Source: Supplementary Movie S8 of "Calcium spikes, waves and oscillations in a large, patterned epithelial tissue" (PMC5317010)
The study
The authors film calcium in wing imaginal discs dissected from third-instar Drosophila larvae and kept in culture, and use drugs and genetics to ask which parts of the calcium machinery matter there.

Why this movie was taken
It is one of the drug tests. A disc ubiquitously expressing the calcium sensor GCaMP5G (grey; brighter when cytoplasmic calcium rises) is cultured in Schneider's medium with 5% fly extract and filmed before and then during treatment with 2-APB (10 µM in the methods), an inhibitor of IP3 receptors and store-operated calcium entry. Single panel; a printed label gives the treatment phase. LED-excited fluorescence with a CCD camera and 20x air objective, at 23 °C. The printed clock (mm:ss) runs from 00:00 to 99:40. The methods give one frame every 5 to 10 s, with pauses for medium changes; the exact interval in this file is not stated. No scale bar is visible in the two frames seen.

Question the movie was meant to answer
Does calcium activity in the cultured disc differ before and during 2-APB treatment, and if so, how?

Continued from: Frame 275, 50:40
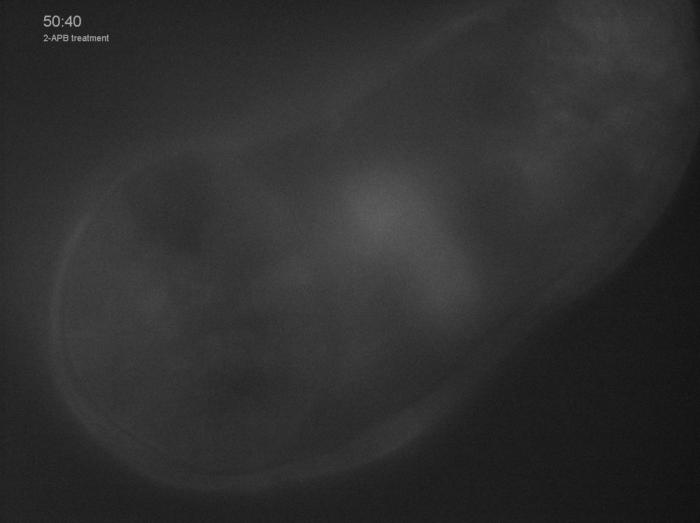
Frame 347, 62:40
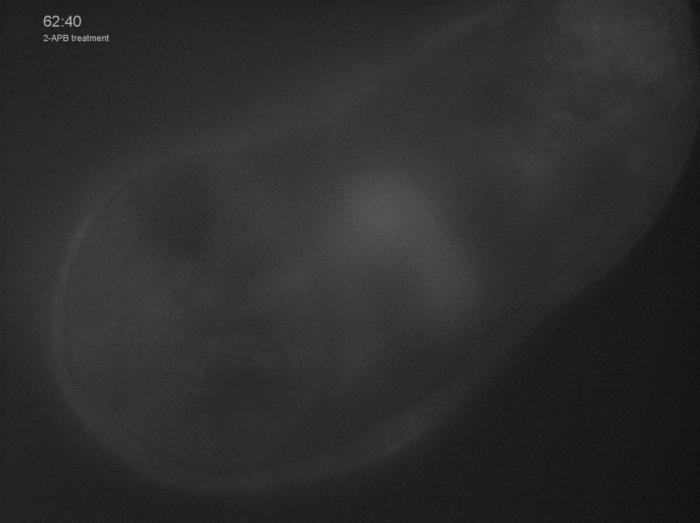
The disc stays almost completely silent under 2-APB, and inhibition is now the best explanation. No pouch, fold, hinge or lower-margin cells visibly fire from 50:40 to 62:40, followed every ten seconds. Including the quiet before 50:40, the pouch has rested for about 16 minutes, nearly four times its longest untreated rest.

One exception is a small spot near the notum margin, which brightens for about 20 s at 60:00 to 60:10, flickers faintly at the same place at 60:30 and never spreads. It may be a local release, in which case the block is not total, but a particle caught there could look the same.

2-APB probably keeps IP3 receptors from starting or relaying release. Reduced store-operated entry could add to this, but is uncertain at 10 µM. Resting signal changes little, so pumps still appear to hold cytoplasmic calcium low, and bleaching is not a sufficient explanation. Declining agonist in the medium or loss of culture health remains possible without washout or a vehicle control.

The hinge glow fades only slightly and keeps its shape, so it probably comes mostly from thick, sensor-rich tissue or drug-insensitive calcium elevation.

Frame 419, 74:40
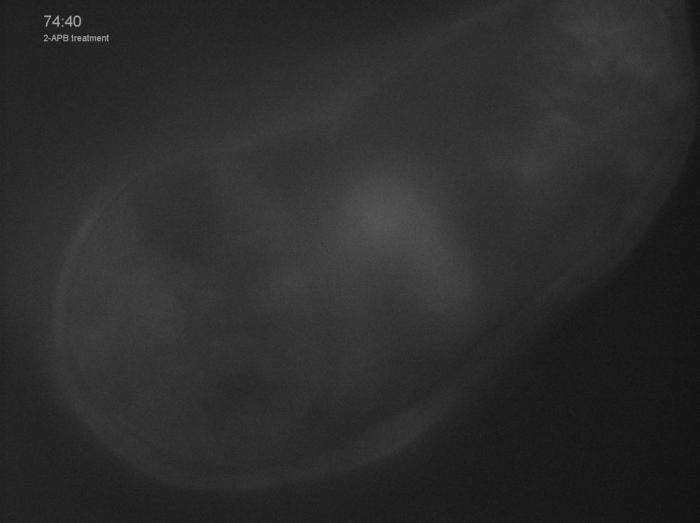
The disc remains silent under 2-APB: no pouch, fold, lower-margin or notum cells visibly fire from 62:40 to 74:40, followed every ten seconds. The pouch has now gone about 28 minutes without an observed transient, long enough for several of its untreated rest-and-fire cycles, so the block there shows no sign of escape while the drug stays on. An untreated transient of usual size would stand out even with this phase's flatter contrast, although very weak single-cell releases could be lost.

Resting GCaMP5G signal also stays low and nearly level. Cells losing membrane integrity or pump function would be expected to let cytoplasmic calcium climb, so widespread cell death is an unlikely cause of the silence. The cells are probably intact but unable to start IP3-receptor release. How full their stores are cannot be read from a cytoplasmic sensor, and fading agonist in the medium remains possible.

The hinge glow keeps its shape and brightness, further favouring thick, sensor-rich tissue over active signalling there.

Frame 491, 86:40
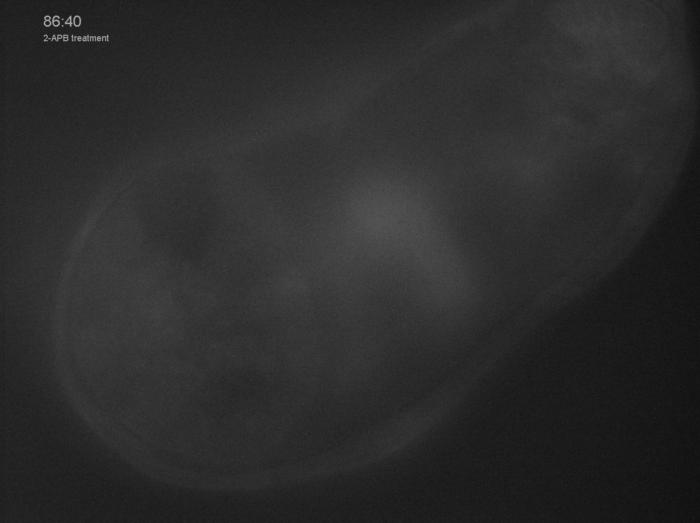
The disc stays silent under 2-APB, with no pouch, fold, lower-margin or notum cells visibly firing from 74:40 to 86:40, followed every ten seconds. The pouch has now gone about 40 minutes without an observed transient, as long as the whole untreated recording, in which it never rested for much more than four minutes. An unusually long natural rest is therefore a poor explanation.

The cells probably still cannot start or relay IP3-receptor release, and nothing suggests that they are adapting to the drug or clearing it. Their resting GCaMP5G signal remains low and nearly level, so leak and pumping appear balanced. The faint notum mottling varies only slightly and does not spread as a wave would, so it probably reflects tissue structure. The hinge glow is also essentially unchanged. Without washout, reversible block still cannot be separated from fading agonist or a lasting loss of excitability.

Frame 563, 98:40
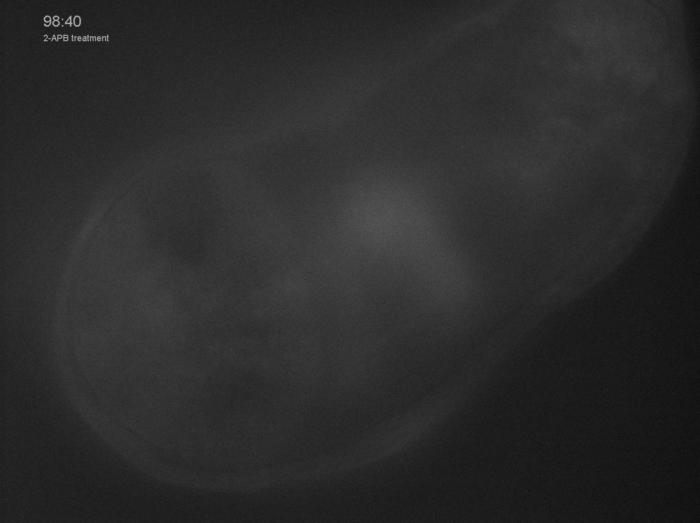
The disc stays silent to nearly the end of the recording: no pouch, fold, lower-margin or notum cells visibly fire from 86:40 to 98:40, followed every ten seconds. The pouch has now gone about 52 minutes without an observed transient, longer than the whole untreated phase. The notum strands look slightly crisper by 98:40, but no signal spreads from them, so a small shift in focus or tissue position is likelier than release.

Calcium activity therefore differs clearly between phases. Untreated cells repeatedly started and relayed waves, whereas under 2-APB they finished one bout and then stopped. Blocked IP3-receptor release explains this best. A contribution from store-operated entry is uncertain, since 10 µM 2-APB enhances it in several vertebrate lines (PMC7460636), and the movie cannot separate the two. The retained, nearly level GCaMP5G signal in the pouch and hinge argues against widespread cell lysis or calcium overload. Time in culture alone is a weaker explanation, because in this study's drug-free fly-extract movie another disc's pouch still fires strongly at about 108 to 114 minutes. Fading agonist or lost excitability in this disc still needs a washout or vehicle control.

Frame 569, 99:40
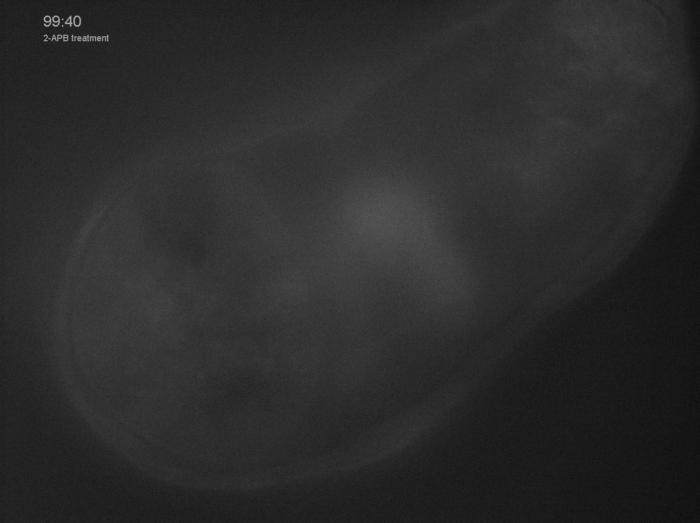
The disc ends the recording silent under 2-APB, with no pouch, fold, lower-margin or notum cells visibly firing from 98:40 to 99:40. Untreated transients lasted tens of seconds, so an event of ordinary size and duration would have been seen, although single-cell or very weak releases could still be lost in the blur and noise.

The cells probably remain unable to start IP3-receptor release, so gap junctions have no wave to relay, and resting GCaMP5G signal stays low because leak and pumping remain balanced. The hinge glow and dark upper wedge keep their form, and the notum strands vary only slightly without any spreading signal. The pouch has now gone about 53 minutes without an observed transient, and no recovery begins before the movie ends, so reversibility remains untested.

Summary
The wing disc is an epithelium of coupled cells that raise calcium, pass the signal to neighbours and then clear it. In other work, agonists in fly extract drive phospholipase C (PMC8601605), and slow disc waves need the IP3 receptor, SERCA and the gap-junction protein Inx2 (PMC4980486). Before the drug, pouch cells fired local transients lasting tens of seconds, rested from about 01:30 to 02:50, then fired again. By 06:20 to 07:40 their groups spread, merged into a belt and moved on as fronts with cells recovering behind them, which suggests regenerative relay. The longest pouch rest was about four minutes (08:50 to 13:00), and bouts recurred to 39:50 from changing sites. Fold, hinge, lower-margin and notum cells also fired; notum-margin bouts recurred every 6 to 10 minutes. In the first drug-labelled views (45:00 to 45:20), pouch cells still relayed a wave. It collapsed and cleared by 46:30, and other regions quietened by 50:40. Apart from one small notum spot at 60:00, no cells then visibly fired through 99:40, while resting signal stayed low and nearly level.

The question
Yes, activity differs: untreated cells fire and relay waves repeatedly, whereas under 2-APB they finish one bout and then stop. The movie answers this clearly for one disc. Compare 00:00, 07:00 and 28:00 with 50:40 and 99:40. The pouch silence, followed every ten seconds, lasts about 53 minutes, longer than the untreated phase. Very weak events could be missed in blur, and flatter display contrast in the drug phase prevents comparing resting brightness between phases. The cause is only partly answered. Blocked IP3-receptor release fits best. Reduced store-operated entry is uncertain, because 10 µM 2-APB enhances it in several vertebrate lines (PMC7460636). Time in culture alone is less likely, since another disc in fly extract without drug still fires at about 108 to 114 minutes, but fading agonist, lost excitability and other 2-APB targets need vehicle, washout and genetic controls.

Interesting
An upper pouch wedge never visibly joins waves that border it, as at 07:00. Its cells may have low excitability, but it is also darker at rest, so low sensor level or tissue depth is at least as likely. Confidence is high in the pattern, low in the cause. A calcium-insensitive co-marker, ionophore and local IP3 uncaging would separate these.

The pouch-hinge fold often stops waves sharply, yet strips beyond it sometimes fire soon afterwards and travel along it (07:20 to 08:40). From 23:50 to 27:40 signal passes the other way, from hinge to fold and adjoining pouch. In a young disc of this study, pouch waves stop at the dorsal hinge folds and a blurred wave is attributed to the peripodial layer, so the fold here may be a leaky coupling boundary or may be bypassed by overlying cells. Confidence is moderate in the sequence and low in the route. Confocal stacks, dye transfer and local innexin knockdown would test it.

The hinge group is brightest at the start, falls over about ten minutes, fires at 24:20 and leaves a steady glow under 2-APB. The changes suggest real calcium signalling. The remainder is probably thick, sensor-rich tissue, because the hinge band also glows at rest in other discs. Confidence is moderate. Ratiometric imaging and calcium chelation would help.

